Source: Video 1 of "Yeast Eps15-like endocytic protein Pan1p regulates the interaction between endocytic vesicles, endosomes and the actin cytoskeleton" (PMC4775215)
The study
The authors work with budding yeast (Saccharomyces cerevisiae) and use live-cell fluorescence imaging, mutants and actin drugs to study how compartments of the endocytic pathway relate to the actin cytoskeleton.

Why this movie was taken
It films untreated wild-type cells carrying two tagged proteins. Hse1-3GFP (an ESCRT-0 component tagged with three GFPs) is used as a marker of endosomes; Abp140-tdTomato labels actin cables. Three panels show the same field: left, Hse1-3GFP in grey; centre, Abp140-tdTomato in grey (labelled "Abp140-Tomato"); right, merge with Hse1 green and Abp140 red. Cells were in logarithmic growth. The two colours were taken simultaneously on a wide-field microscope with an image splitter and one camera, so structures can move in and out of focus. Frames are 1 s apart; the printed clock runs from 00:00 to 00:15 (16 frames). No scale bar is visible in the frames shown.

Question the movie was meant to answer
Where are the Hse1-3GFP structures relative to the Abp140-labelled actin, and how does each behave over time?

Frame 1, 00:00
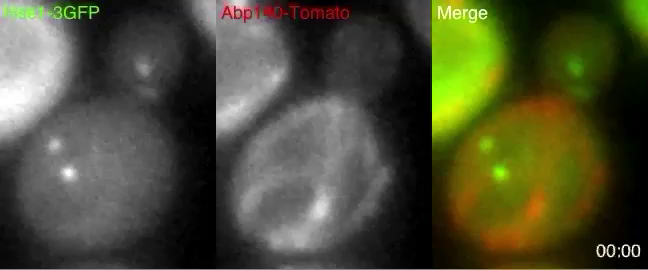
The large yeast cell runs two systems side by side: endosomes that sort internalised cargo, and actin cables that serve as tracks. Hse1 partners Vps27 in ESCRT-0, which holds ubiquitinated membrane proteins on endosomes for sorting toward the vacuole, so Hse1-3GFP puncta report endosomes, each perhaps a cluster. Abp140-tdTomato decorates cables, which in yeast are formin-built, tropomyosin-stabilised bundles that carry myosin V cargo toward the bud and continually flow and turn over. The movie asks whether endosomes sit on these cables and move with them, or keep their own positions and motion.

At the start, the large cell holds two compact endosomal puncta close together in one half, over a diffuse pool that is probably cytosolic Hse1. Its cables follow the cortex and cross the interior, with one especially bright stretch that is probably a thick or overlapping bundle. The puncta lie away from the brightest cables, though the stronger one falls near a faint strand, so contact remains open. The adjoining small cell, possibly its bud, has one moderately bright Hse1 spot, a fainter Hse1 structure on its side facing the large cell, and no resolvable cables. One widefield frame cannot separate true contact from overlap in depth, nor show movement.

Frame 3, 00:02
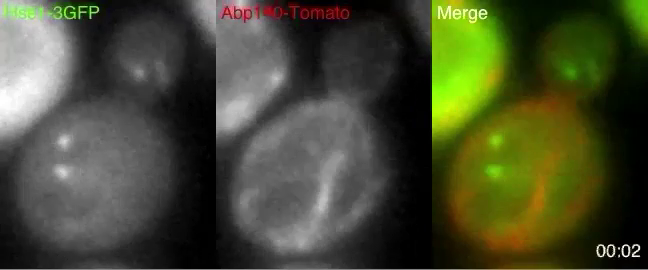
The mother-sized cell's endosomes and its main actin cable are changing independently. The two Hse1 puncta shift sideways in opposite directions, a fraction of a micrometre if the cell is about 5 µm wide. They stay separate and clear of the bright cable, so this cable is not carrying them. Their short opposing steps suggest local jostling or confined diffusion, though fainter cables or tethers could contribute.

The cable's compact bright stretch becomes a long, thinner band, extending over a micrometre toward the small cell in two seconds. Formins at the bud neck extend cables away from the bud at about 0.3 to 0.7 µm/s (PMC7900418). If the small cell is the bud, this stretch lengthens in the opposite sense, so it is more probably a cable swinging or tilting into the focal plane. Its brightest part dims only slightly more than the whole cell's Abp140 signal, which is already bleaching, so the dimming says little about lost filament.

The small cell's fainter Hse1 structures shift and separate beside its main spot, so it probably holds several mobile endosomes, still without resolvable cables.

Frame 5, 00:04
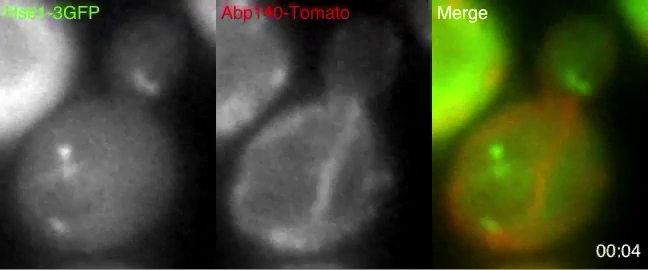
The large cell now shows a long actin cable running from near its far cortex to its junction with the small cell, strengthening the idea that the small cell is its bud. In budding yeast the formin Bnr1 at the neck feeds new filament into the mother at well under 1 µm/s in most measurements (PMC7900418). The neck end appears already by 00:03, adding over 1.5 µm of visible cable in one second, so a tilting cable coming into focus explains it better than growth.

The mother's two endosomes close from roughly 1 to 0.65 µm apart, assuming a 5 µm cell, mainly because one moves toward the other, which dims. They approach without visible fusion and stay over 1 µm from the long cable, so it is not driving this. A third Hse1 spot sharpens near bright cortical actin out of a faint smear that drifts about 0.4 µm along the cortex over the two seconds, probably an endosome rising into focus.

The small cell's endosomes gather into a short bar on its mother-facing side. That puts them near the cable's end, but contact or transport is not shown.

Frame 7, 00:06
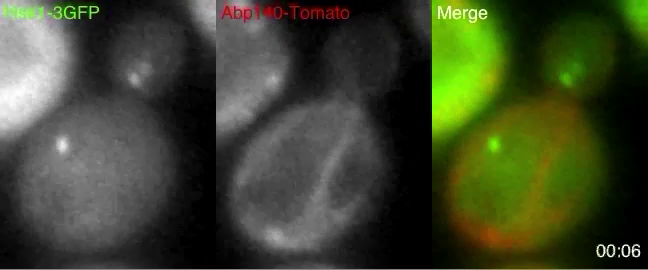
The mother's endosomes and actin cables keep remodelling independently, and only one Hse1 endosome now stays clearly visible. Its dimmer partner is lost within one second while the bright one holds position and shows no obvious gain in signal. Fusion is therefore unproven, and the partner has more probably left focus or slipped behind its neighbour. The survivor then steps about 0.25 µm, assuming a 5 µm cell, yet stays roughly 2 µm from the long cable, as expected for confined motion rather than transport along it. The third Hse1 spot fades over two seconds while the cortical actin beside it persists, so their earlier closeness was brief or only apparent.

The long cable persists but loses its bright stretch and slants more, while its end away from the bud broadens and joins strands along the cortex. This is probably bundle sliding or tilting.

The bud's endosome bar contracts to one spot, then shows a spot with a fainter neighbour, consistent with several mobile endosomes rather than one stable compartment.

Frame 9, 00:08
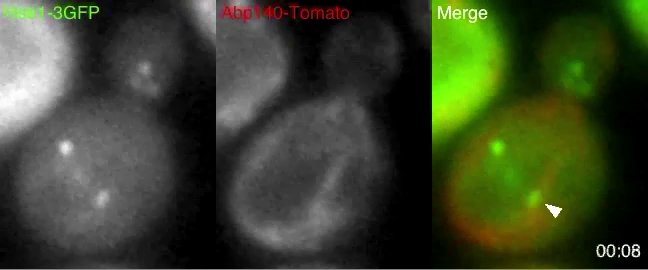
An endosome now lies against the mother's long actin cable, the first close pairing in this movie. A second bright Hse1 punctum appears between 00:07 and 00:08 beside the cable's bud-distal part (the authors' arrowhead), within about 0.15 µm of the cable's midline (assuming a 5 µm cell) and so overlapping it within the blur of the microscope. A faint, blurred Hse1 trace already lies about half a micrometre away at 00:07, so the endosome probably rose into focus near the cable rather than running in from elsewhere. Whether it is bound to the cable or merely above or below it remains open.

The original bright endosome barely moves, still well away from the cable. Faint Hse1 signal returns beside it, then lies further into the cell, supporting a partner that left focus rather than fused.

The cable keeps its bud-distal stretch while its neck end fades, through tilting or disassembly. The bud's endosomes spread into at least three spots, then blur again, confirming a mobile group.

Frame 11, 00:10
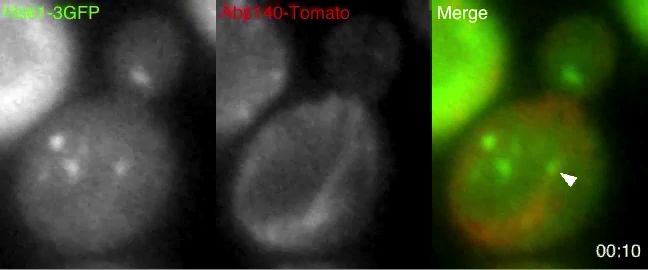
An endosome now appears to travel along the mother's long actin cable toward the bud, the first motion here that fits cable-guided transport. The arrowheaded Hse1 punctum shifts about 0.2 µm by 00:09, dimming and stretching along the cable's direction, then lies roughly 1 µm further on at 00:10 (assuming a 5 µm cell), parallel to the cable and still overlapping it. Cables in yeast extend away from the bud at about 0.3 to 0.7 µm/s (PMC7900418), so flow would carry it the wrong way. Myosin V walks budward and is a possible motor, though not imaged; it carries secretory vesicles at about 3 µm/s (PMC9671497), faster than this step. Diffusion, or a different endosome entering focus, remains possible after a single large step.

The cable again shows faintly up to the neck, so its earlier fading was more probably tilting than disassembly.

Away from it, the original endosome drifts about 0.3 µm toward nearby cortex while its partner brightens about 1 µm away, further weakening fusion. The bud's endosomes regather into a bar.

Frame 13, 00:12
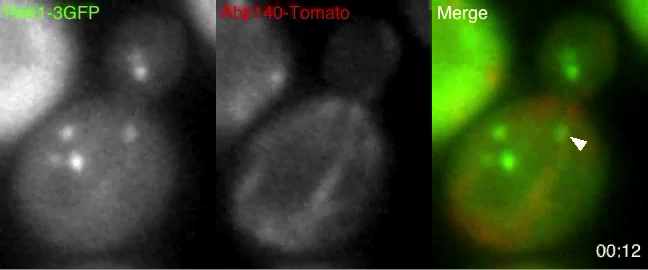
The mother's arrowheaded endosome keeps going toward the bud, but it no longer lies squarely on the long actin cable. It advances roughly 0.9 µm in the first second, dimming and smearing along its path, then about 0.3 µm in the next, regaining a compact shape. With the previous step, that is three moves budward, totalling about 2 µm by 00:12 (assuming a 5 µm mother), which free diffusion or a chance swap of endosomes would rarely produce. Yet at 00:11 its path veers some 20° from the cable, leaving it about 0.4 µm to the inner side. At 00:12 it sits near the neckward limit of the resolved cable, with only a faint trace of Abp140 under it. A dimmer strand, or a cable bending out of focus, could still guide it, but direct contact is seen only for the first part of the run. The endosome is still about 1 µm short of the neck, so delivery into the bud is not shown.

The cable persists and straightens as its broad bud-distal junction with the cortex fades. Well away from it, the original endosome drifts about 0.4 µm and its partner about 0.2 µm, remaining separate; the partner brightens to become the brightest endosome in the mother while the original dims, as if the two sit at different depths. The bud's bar resolves into a bright spot near the mother and a fainter one deeper inside.

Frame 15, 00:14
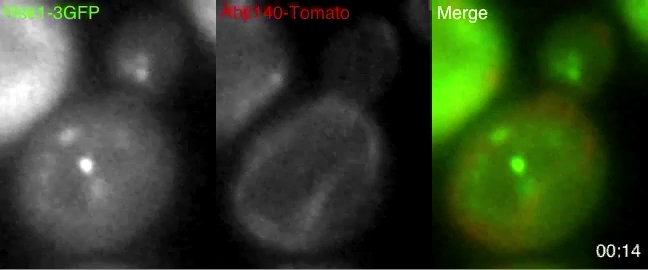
The budward run has stalled, and the mother's travelling endosome fades before it reaches the bud. By 00:13 this Hse1 punctum moves only about 0.2 µm, mostly sideways, while the long cable's resolved end draws back to about 1 µm from it. At 00:14 only a faint trace remains there. Detachment from a track would explain the pause, but cable and endosome may simply have left the focal plane. Neither a neck crossing nor an arrival in the bud is visible, so delivery remains unproven, though the earlier three-step run stands.

The cable keeps its bud-distal stretch. A diffuse Hse1 structure appears beside its inner end at 00:14. It is a different endosome entering focus rather than the traveller come back, because a weak trace of it is already there at 00:13 while the traveller is still visible near the neck.

The brightest endosome, formerly the original's dimmer partner, drifts about 0.35 µm further into the cell yet stays about 1 µm from the cable. Its neighbour nearer the cortex moves back and forth, as in confined motion. The bud's endosomes merge into one blur, then spread again, still clustered near the mother.

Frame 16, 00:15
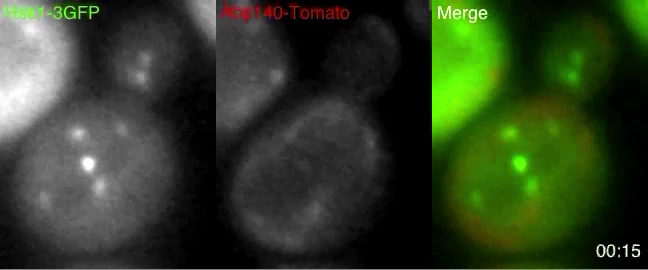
The mother's endosomes persist as its long actin cable drops out of view, so they do not visibly disperse without a resolved track. Within one second the cable's inner stretch shrinks to a short, faint remnant. Disassembly is possible, but five Hse1 puncta are now resolved in the mother, so a small focus shift probably contributes.

The diffuse structure over the cable's inner end sharpens almost in place, supporting a different endosome rising into focus. A faint compact punctum also reappears about 0.3 µm neckward of the traveller's last trace. It is probably the same endosome, which favours focus loss over disappearance, but it remains about 1 µm short of the neck with no clear cable beneath it.

The brightest endosome barely moves, while its cortical neighbour steps about 0.3 µm, and the bud's group resolves into two spots. Overall, the movie shows one plausible cable-guided run among mostly confined endosomes; it identifies neither the motor nor a delivery into the bud.

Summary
Hse1 marks endosomes where ESCRT-0 captures ubiquitinated cargo; Abp140 marks actin cables, the tracks for myosin V transport toward the bud. Most of the mother's endosomes moved locally, by about 0.1 to 0.3 µm per second, away from the resolved cables. Two drew together by 00:04 and one was lost from view by 00:05, without evidence of fusion; the returning partner had become the brightest by 00:12. A long cable became visible reaching the neck by 00:03 to 00:04, probably by tilting into focus. From 00:08 an endosome overlapped this cable, then moved roughly 2.3 µm budward by 00:12, assuming a 5 µm mother. It lay on the cable until 00:10 but about 0.4 µm beside it at 00:11. It stalled at 00:13, faded, and a probable trace remained about 1 µm short of the neck at 00:15. Endosomes in the presumed bud repeatedly spread and regathered near the mother. By 00:15 five puncta were visible in the mother while the cable was nearly lost. Abp140 signal fell by more than half over the movie, in this cell and its neighbour alike, as expected for bleaching. The cable's abrupt loss in the last second was faster than that, so focus change or disassembly must have contributed.

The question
The movie answers this partly. Most mother endosomes lie away from bright cables and move in small, confined steps (00:00, 00:04, 00:12), while cables shift, appear and fade independently. One endosome overlaps a cable from 00:08 to 00:10 and moves parallel to it, the best evidence for association; it continues budward to 00:12 without clear overlap. The pause and fading at 00:13 to 00:14 leave detachment or focus loss open. Overlap in a single widefield plane cannot prove contact, and 1 s sampling leaves identity uncertain across the largest step. In the study's companion drug movie, the arrowheaded endosome of a formin-inhibited cell without visible cables stays within about 0.3 µm for 29 s. That fits a need for cables in long runs, but it is one chosen endosome. This movie alone shows neither that actin is required nor which motor acts, and no endosome is seen crossing the neck.

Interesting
The travelling endosome's net speed, about 0.6 µm/s with steps up to nearly 1 µm, opposes the bud-to-mother cable flow known from other work. This could mean myosin V transport, though secretory vesicles on Myo2 move at about 3 µm/s (PMC9671497), and earlier endocytic vesicles ride cables passively, independently of type V myosins (PMC8628263). Confidence is moderate for directed movement, low for the motor. Faster 3D imaging in conditional myo2 mutants, with simultaneous Myo2 labelling, would test it.

The bud's endosomes stay mostly clustered near the mother through their rearrangements. They could be tethered to one another, the vacuole or the neck region. Clustering is clear here; tethering is a guess. Vacuole and septin markers, followed by acute actin depolymerisation, could show what holds them.

Abp140 signal in the bud is under half that in the mother, where it is slightly stronger (by up to a fifth) opposite the bud. Other work places ABP140 mRNA at that distal pole, so local synthesis might bias the reporter. However, the companion movie's CK-666-treated cell has a brightly labelled bud, so the reporter can reach bud actin, and depth or bud stage may explain the dimness here. Missing bud cables need not mean missing actin. Phalloidin staining and z-stacks would compare reporter with total F-actin.

